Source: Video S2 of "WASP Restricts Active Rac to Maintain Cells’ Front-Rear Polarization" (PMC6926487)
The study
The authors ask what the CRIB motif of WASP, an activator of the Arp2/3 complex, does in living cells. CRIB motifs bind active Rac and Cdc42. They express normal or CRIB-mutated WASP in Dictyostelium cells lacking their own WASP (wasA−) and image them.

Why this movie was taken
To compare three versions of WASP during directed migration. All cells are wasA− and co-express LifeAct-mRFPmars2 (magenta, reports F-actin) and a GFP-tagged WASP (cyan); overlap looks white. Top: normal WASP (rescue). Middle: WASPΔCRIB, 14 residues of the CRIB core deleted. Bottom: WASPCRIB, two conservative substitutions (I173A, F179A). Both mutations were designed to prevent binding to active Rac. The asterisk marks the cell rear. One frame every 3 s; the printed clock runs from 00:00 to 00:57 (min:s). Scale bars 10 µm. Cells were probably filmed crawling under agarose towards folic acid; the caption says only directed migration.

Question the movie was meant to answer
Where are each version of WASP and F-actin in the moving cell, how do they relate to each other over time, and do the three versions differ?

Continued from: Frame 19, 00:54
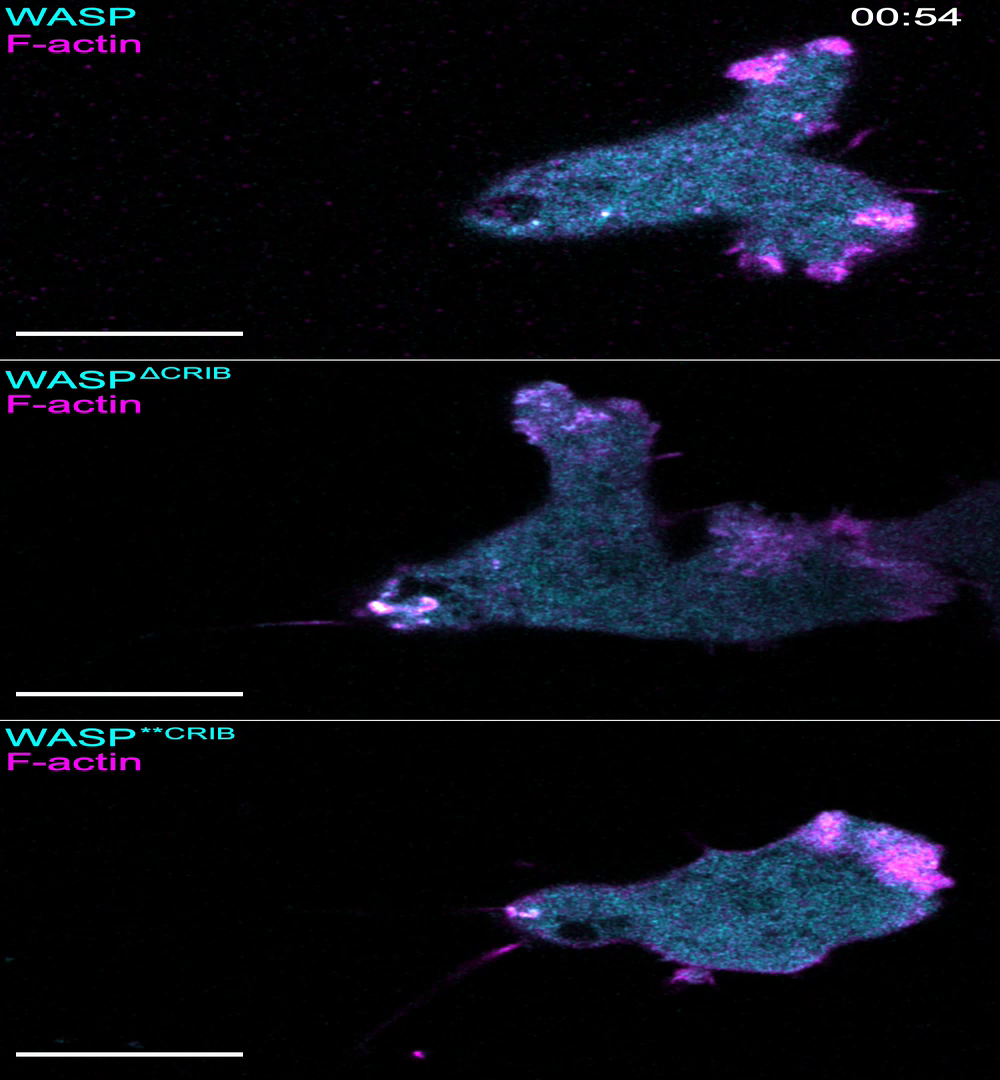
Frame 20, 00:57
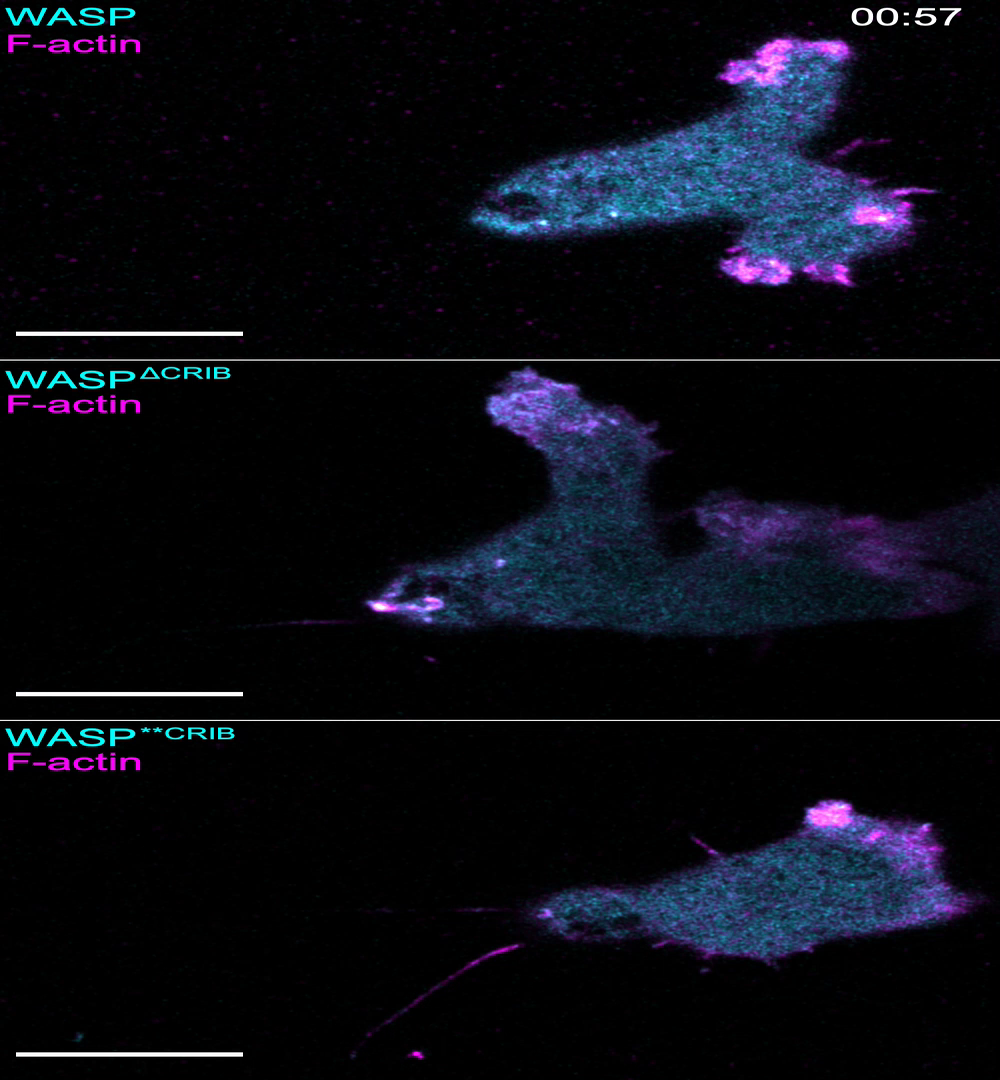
Normal WASP is already winding down its latest bursts as the movie ends, while WASPΔCRIB appears at both ends of its cell. In the rescue cell, the two rear spots of 00:54 still hold WASP and F-actin, the brighter one having lost some of both, and the forward flank spot is gone.

The WASPΔCRIB tail ends with a few bright WASP–actin structures, well below its starting load but still far more than the rescue rear, and the rear barely advances in this interval. Its mid-body spot has persisted about 42 s. The WASPCRIB cluster dims to one small, weak WASP–actin spot as the rear advances about 1.2 µm, so its assembly can be dismantled. Both mutant cells dim overall here, so a focus shift could contribute.

WASPΔCRIB extends its side protrusion about 1 µm, and its F-actin-rich tip is now peppered with small WASP puncta. WASPCRIB loses most of its broad frontal F-actin, brightens a compact flank knob and pushes another part of its front forward by about 1 µm. CRIB mutation thus spares recruitment and protrusion but probably slows clearance of WASP–actin from the rear, more severely in WASPΔCRIB. In another movie of this study, an active-Rac marker forms puncta in the rears of both mutants but stays frontal in a rescue cell. That fits misplaced Rac, without excluding stalled pits.

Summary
The cells crawl by assembling branched actin at the front while the tail retracts. From other work, SCAR/WAVE usually drives pseudopods, and WASP arrives at clathrin-coated pits for 3–4 s as they internalise (PMC5800805); neither SCAR/WAVE nor clathrin is labelled here. In the rescue cell, normal WASP forms small, nearly substrate-fixed spots with F-actin, then leaves about one frame before the F-actin does, as at 00:18–00:24 and 00:33–00:39. New spots keep replacing them through 00:57. WASPΔCRIB instead holds WASP–actin structures in the tail throughout, rearranging from patches (00:00) to meshwork (00:36) and puncta (00:45). Their area is steady to 00:42, then falls by about half, leaving a few thick structures. WASPCRIB gathers a much smaller set of tail spots into a rear-tip cluster by 00:36, then reduces it to one weak spot by 00:57. All three cells keep remodelling F-actin protrusions, mostly without distinct WASP puncta; the exception is the WASPΔCRIB side protrusion from 00:51. Over 57 s their rears advance roughly 9 (rescue), 11 (ΔCRIB) and 16 µm (CRIB), so tail accumulation did not visibly prevent retraction. Cells with no WASP at all retract their tails poorly (PMC5800805).

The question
The movie answers partly. Normal WASP is mostly cytoplasmic, with brief spots behind the front where F-actin outlasts WASP; 3 s sampling rarely shows which arrives first. WASPΔCRIB is also diffuse but coincides with F-actin in the tail in every frame. WASPCRIB does so more weakly (clearest 00:00–00:45, nearly cleared at 00:57). An intact CRIB motif is therefore not required for WASP to gather with actin, and probably helps to limit or clear it. F-actin fronts form with all versions. One cell per version cannot establish how general or severe the difference is, and late focus changes may exaggerate the mutants' losses. Rac is not imaged here. In another movie of the study, an active-Rac marker stays frontal in a rescue cell but also forms puncta in both mutants' rears, so the CRIB motif probably helps keep active Rac out of the tail. Loss of Rac binding itself is not tested by either movie.

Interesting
1. Rescue spots move under about 0.5 µm before vanishing, whereas mutant tail assemblies travel with the rear. Stalled pits may be swept backward relative to the cell and collected, or WASP and misplaced active Rac may drive actin there directly. The motion is clear, the cause uncertain. Imaging clathrin, WASP and an active-Rac marker in the same cell would separate these.

2. The WASPΔCRIB mid-body spot, followed for about 42 s, is WASP-rich alone from 00:15, gains F-actin abruptly at 00:30 and then appears as a close pair that keeps F-actin to 00:57. Recruitment may work while actin triggering or WASP release is slow, or two neighbouring sites may fire in turn. Confidence is moderate for persistence, low for mechanism, with one example. Faster TIRF of WASP, clathrin and Arp2/3 would time each step.

3. WASPΔCRIB appears with F-actin in a side protrusion at 00:51, where two lobes have just closed over a gap, and puncta then spread across the tip by 00:57. Mutant WASP might join a closing cup, or replace SCAR/WAVE locally, as normal WASP can when SCAR is lost (PMC5800805). Confidence is high for the puncta, low for the cause. Imaging SCAR/WAVE with WASPΔCRIB would test it. The long retraction fibres behind both mutants are not a safe CRIB effect, because a rescue cell in another movie of the study trails them too.

